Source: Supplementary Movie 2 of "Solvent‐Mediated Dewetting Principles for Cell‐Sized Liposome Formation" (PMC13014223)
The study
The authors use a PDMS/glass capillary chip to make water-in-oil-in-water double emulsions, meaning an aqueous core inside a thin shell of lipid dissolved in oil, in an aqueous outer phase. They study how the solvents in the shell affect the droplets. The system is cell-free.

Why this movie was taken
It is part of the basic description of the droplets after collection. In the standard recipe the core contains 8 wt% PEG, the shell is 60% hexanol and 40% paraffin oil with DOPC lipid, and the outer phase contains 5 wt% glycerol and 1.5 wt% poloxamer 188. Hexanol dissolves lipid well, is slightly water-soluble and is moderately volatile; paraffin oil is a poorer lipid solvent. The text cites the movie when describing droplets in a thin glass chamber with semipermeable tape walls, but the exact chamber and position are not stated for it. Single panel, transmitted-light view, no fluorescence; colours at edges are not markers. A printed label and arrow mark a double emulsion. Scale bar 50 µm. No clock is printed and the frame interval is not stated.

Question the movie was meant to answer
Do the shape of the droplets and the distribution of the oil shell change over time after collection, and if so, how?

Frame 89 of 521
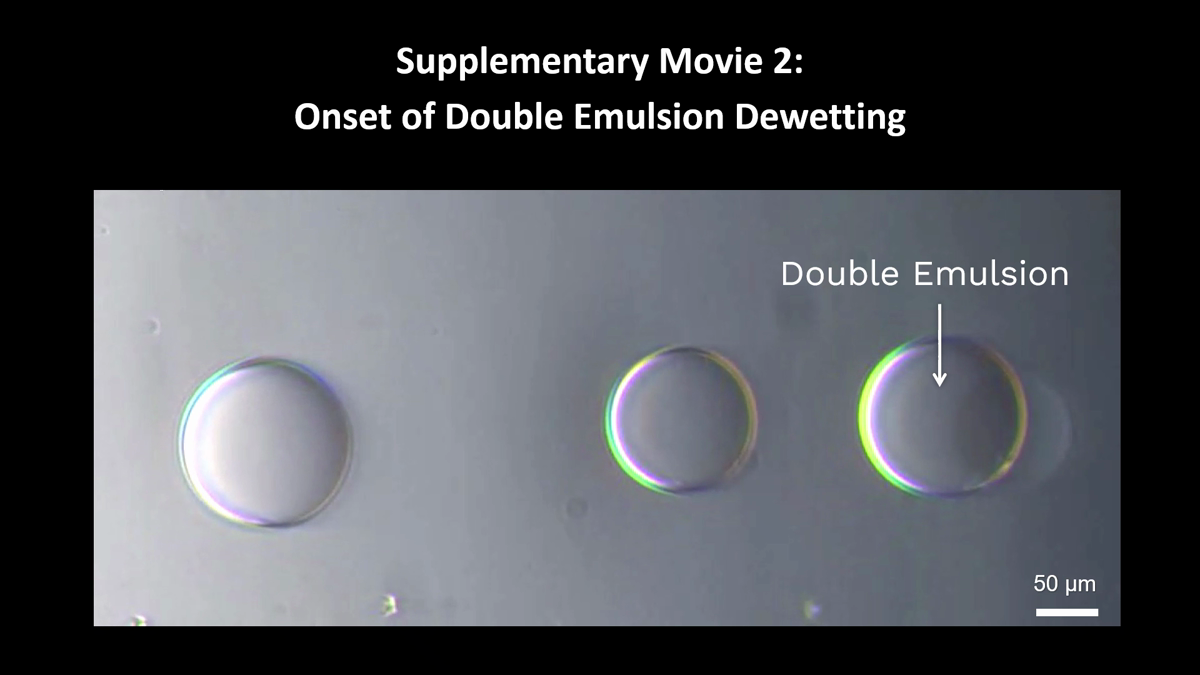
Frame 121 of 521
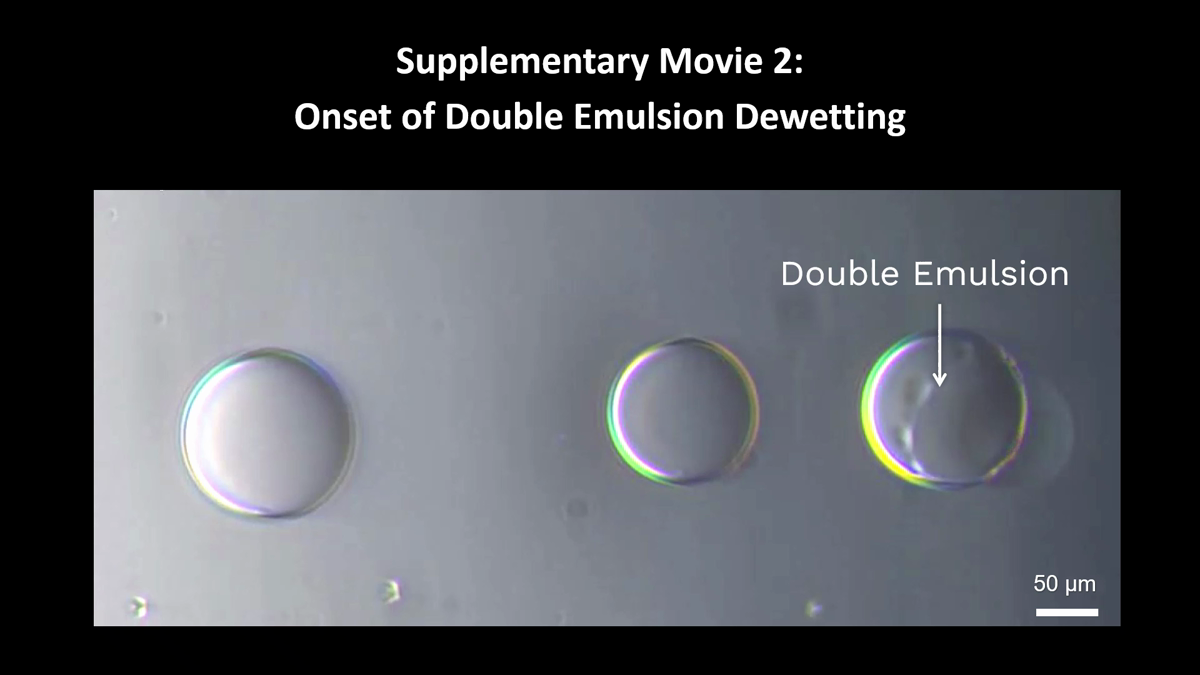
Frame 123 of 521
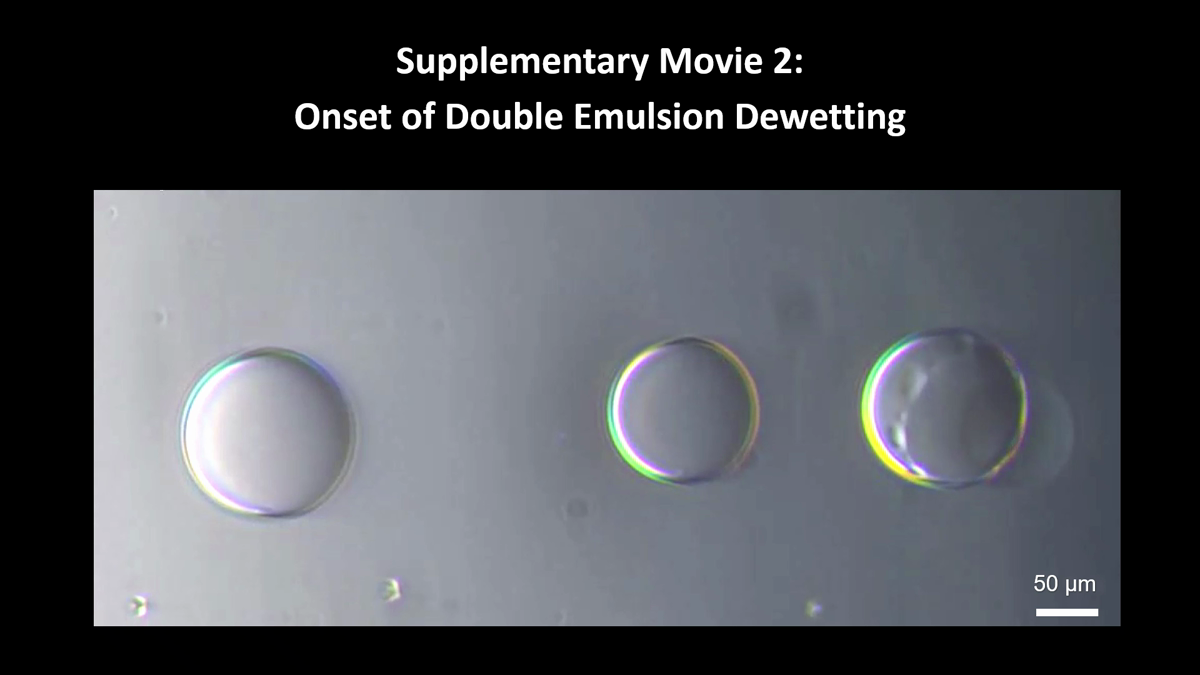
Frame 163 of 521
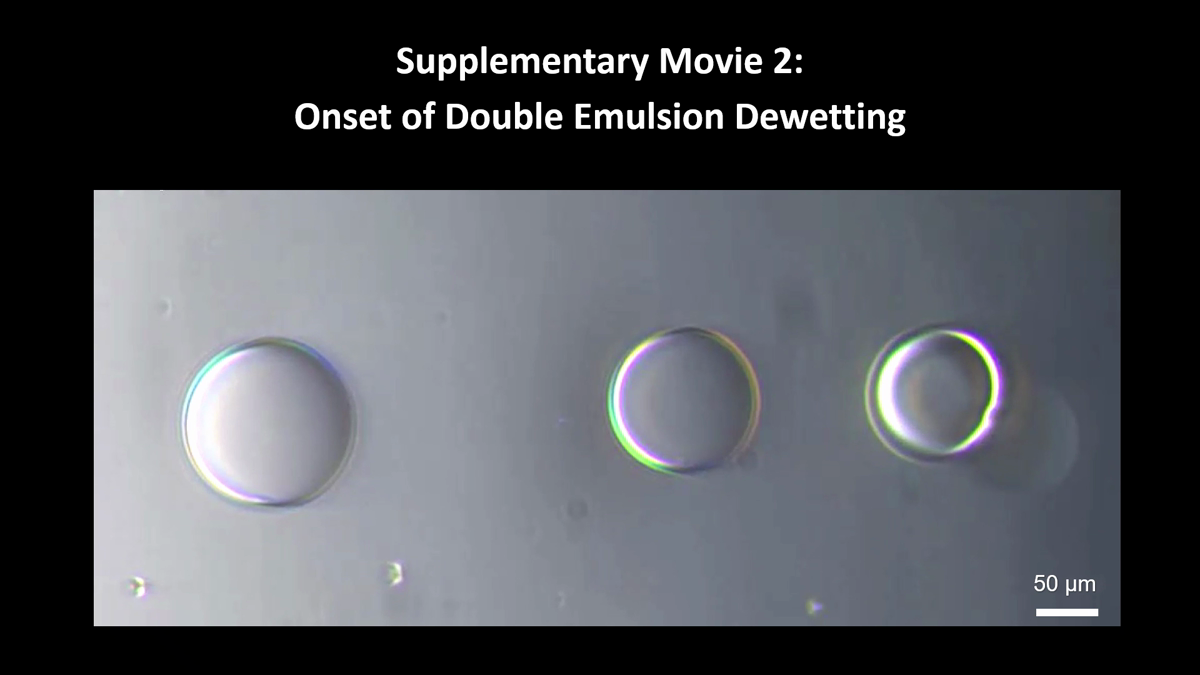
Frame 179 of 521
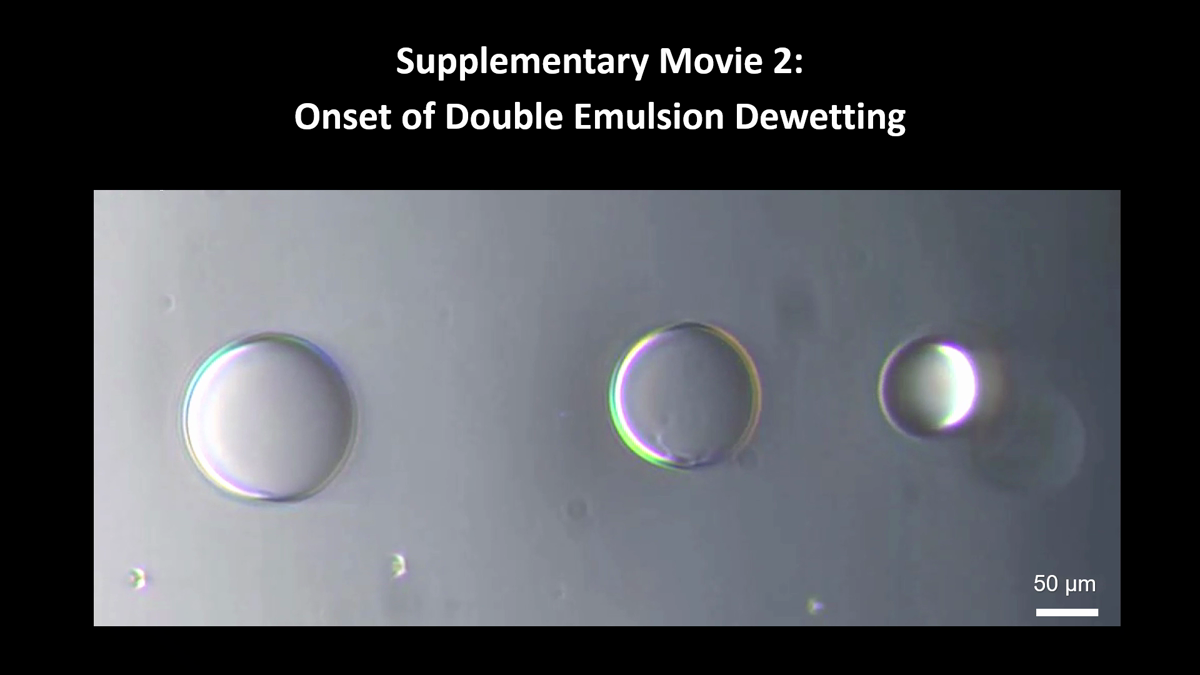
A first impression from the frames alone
Sweep and retreat may be one contact line crossing first one face of the core, then the other. The notes describe two stages: lumps swept to the far rim at constant diameter, then oil contracting into a pocket. After each sweep, however, the oil does not remain piled as a crescent at the far rim; a nearly complete, fairly even bright ring appears (frames 149, 223, 402) and closes inward. This is what a single opening would look like in projection if it began on one face near the rim, spread until its edge passed the equator all round, and then shrank over the opposite face to leave a lens. Diameter would necessarily hold in the first half and fall in the second without a change of mechanism. Oil is lighter than a PEG core, so the shell should be thinnest underneath and the lens should end above, which fits but is not seen.

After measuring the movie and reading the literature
One hole opens around the whole oil shell
In all three droplets of this movie the oil coat appears to peel back from one hole whose edge crosses one face, rounds the rim and closes on the opposite face, so the apparent sweep and retreat is probably one continuous opening, although no side view exists to prove it.

What could not be tested comes first: no side view or fast confocal stack of the event was available to me, and the front is unresolved at the limb. The one test available, constant speed through the limb, went against the strict form of the claim.

Each double emulsion is a watery core in a thin oil coat. The question is whether lumps sweeping across the droplet, then a ring closing to a pocket, are one event in projection. The sequence is present in 3 of 3 droplets. With drift removed, the front climbs to the far rim and the oil edge returns in one arch, 3 of 3. A full closed ellipse, expected for a hole on a sphere, is clear in 1 of 3. Circles placed by hand in 2 of 3 give a half-angle that keeps increasing: 26 to 73 then 108 to 149 degrees in the largest, 28 to 62 then 114 to 137 in the middle.

Movie 3 gives partial independent support. Of four droplets I enlarged, chosen by eye, two show a face-on hole whose rim reaches the limb before a ring closes to a pocket; one is ambiguous and one too fast. Movies 4 and 7 could not test it.

Several measurements limit the claim. The leading front drops from 2.6-3.0 to about 1.5 degrees per frame after the limb in 3 of 3, on different tracked edges. The middle droplet crosses the limb faster than before or after. Outline size falls slightly during the sweep in the fits. By the printed bar, droplets may be flattened in a thin chamber.

A fixed axis also fails in 2 of 2 fitted droplets: tilt falls from 59 to 41 and from 37 to 16 degrees. The late ring is centred in one droplet, partly toward the start in one, and leans to the far side in the labelled one. So lopsided growth is suggested, but no rule for pocket position follows. Unequal oil thickness and turning of the droplet are both untested, as is which face is uppermost.

The source says monolayers zip and oil gathers on one side. Figures 2 and 3 show start and end shapes. Figures 1, 4, 5 and 6 remained unopened when calls ran out, so I do not claim the path is absent from the paper. A moving circular contact line is already the basis of a published model. I rate this a clear filmed case of known dewetting physics, probably one opening per droplet here, with a modest open question about its asymmetry.

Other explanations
1. Oil piles at the far rim, then contracts by a second mechanism. For: brief thickening at the far rim, labelled droplet frames 128-140, and slower motion after the limb in 3 of 3. Against: no dwell seen in 3 of 3; near-centred ring in the largest; face-on holes in 2 of 4 inspected Movie 3 droplets. About 0.08.
2. First reader's simplest form, one symmetric hole about a fixed axis at constant speed. Against: axis tilt changes in 2 of 2 fitted, speed changes. The labelled droplet is the least contrary, since its late ring leans to the far side. About 0.05 as stated; a single opening without those two conditions is the best explanation.
3. Single hole plus turning of the droplet. A variant of the best explanation; there is no surface mark to test it. About even with unequal front speed (inference).
4. Several holes merging. One closed edge in the largest droplet; not excluded for the labelled and middle droplets or for the Movie 3 droplets with odd remnants. About 0.07.
5. Focus or drift artefact: the first sweeps occur outside the focus changes, and drift was removed. Under 0.02.

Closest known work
Nearest: PMC6189964 (opened in passages), a double-emulsion dewetting model with a circular three-phase contact line of changing half-angle. Same: one contact line takes the inner drop from engulfed to partly engulfed. Left as new: filmed front on a thin lipid-oil shell rounding the limb, with a shifting axis.
PMC13102286 (opened in passages): double-emulsion dewetting; varied induction time, then rapid once the pocket forms; no travelling hole in passages read.
PMC4735860 (opened in passages): octanol double emulsions form a side pocket; no front in passages read.
PMC11618511 (opened in passages): same device type, solvent extraction; no front in passages read.
PMC4455131 (abstract only): circular dewetting hole with pearling rim on flat water; resembles the lumpy edge.

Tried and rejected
Automatic search for the projected hole edge failed: it locked onto the smallest allowed circle or the droplet rim, so it is neither support nor refutation; ellipses were hand-set and checked by overlay, with the circles visibly approximate. The outline tracker failed on the labelled droplet; a left-arc fit replaced it. A single sine (constant angular speed) fits only roughly, rms 0.04-0.07 R: constant speed rejected. Labelled droplet was not circle-fitted. Upper versus lower face could not be read from focus. First script failed on a missing module.

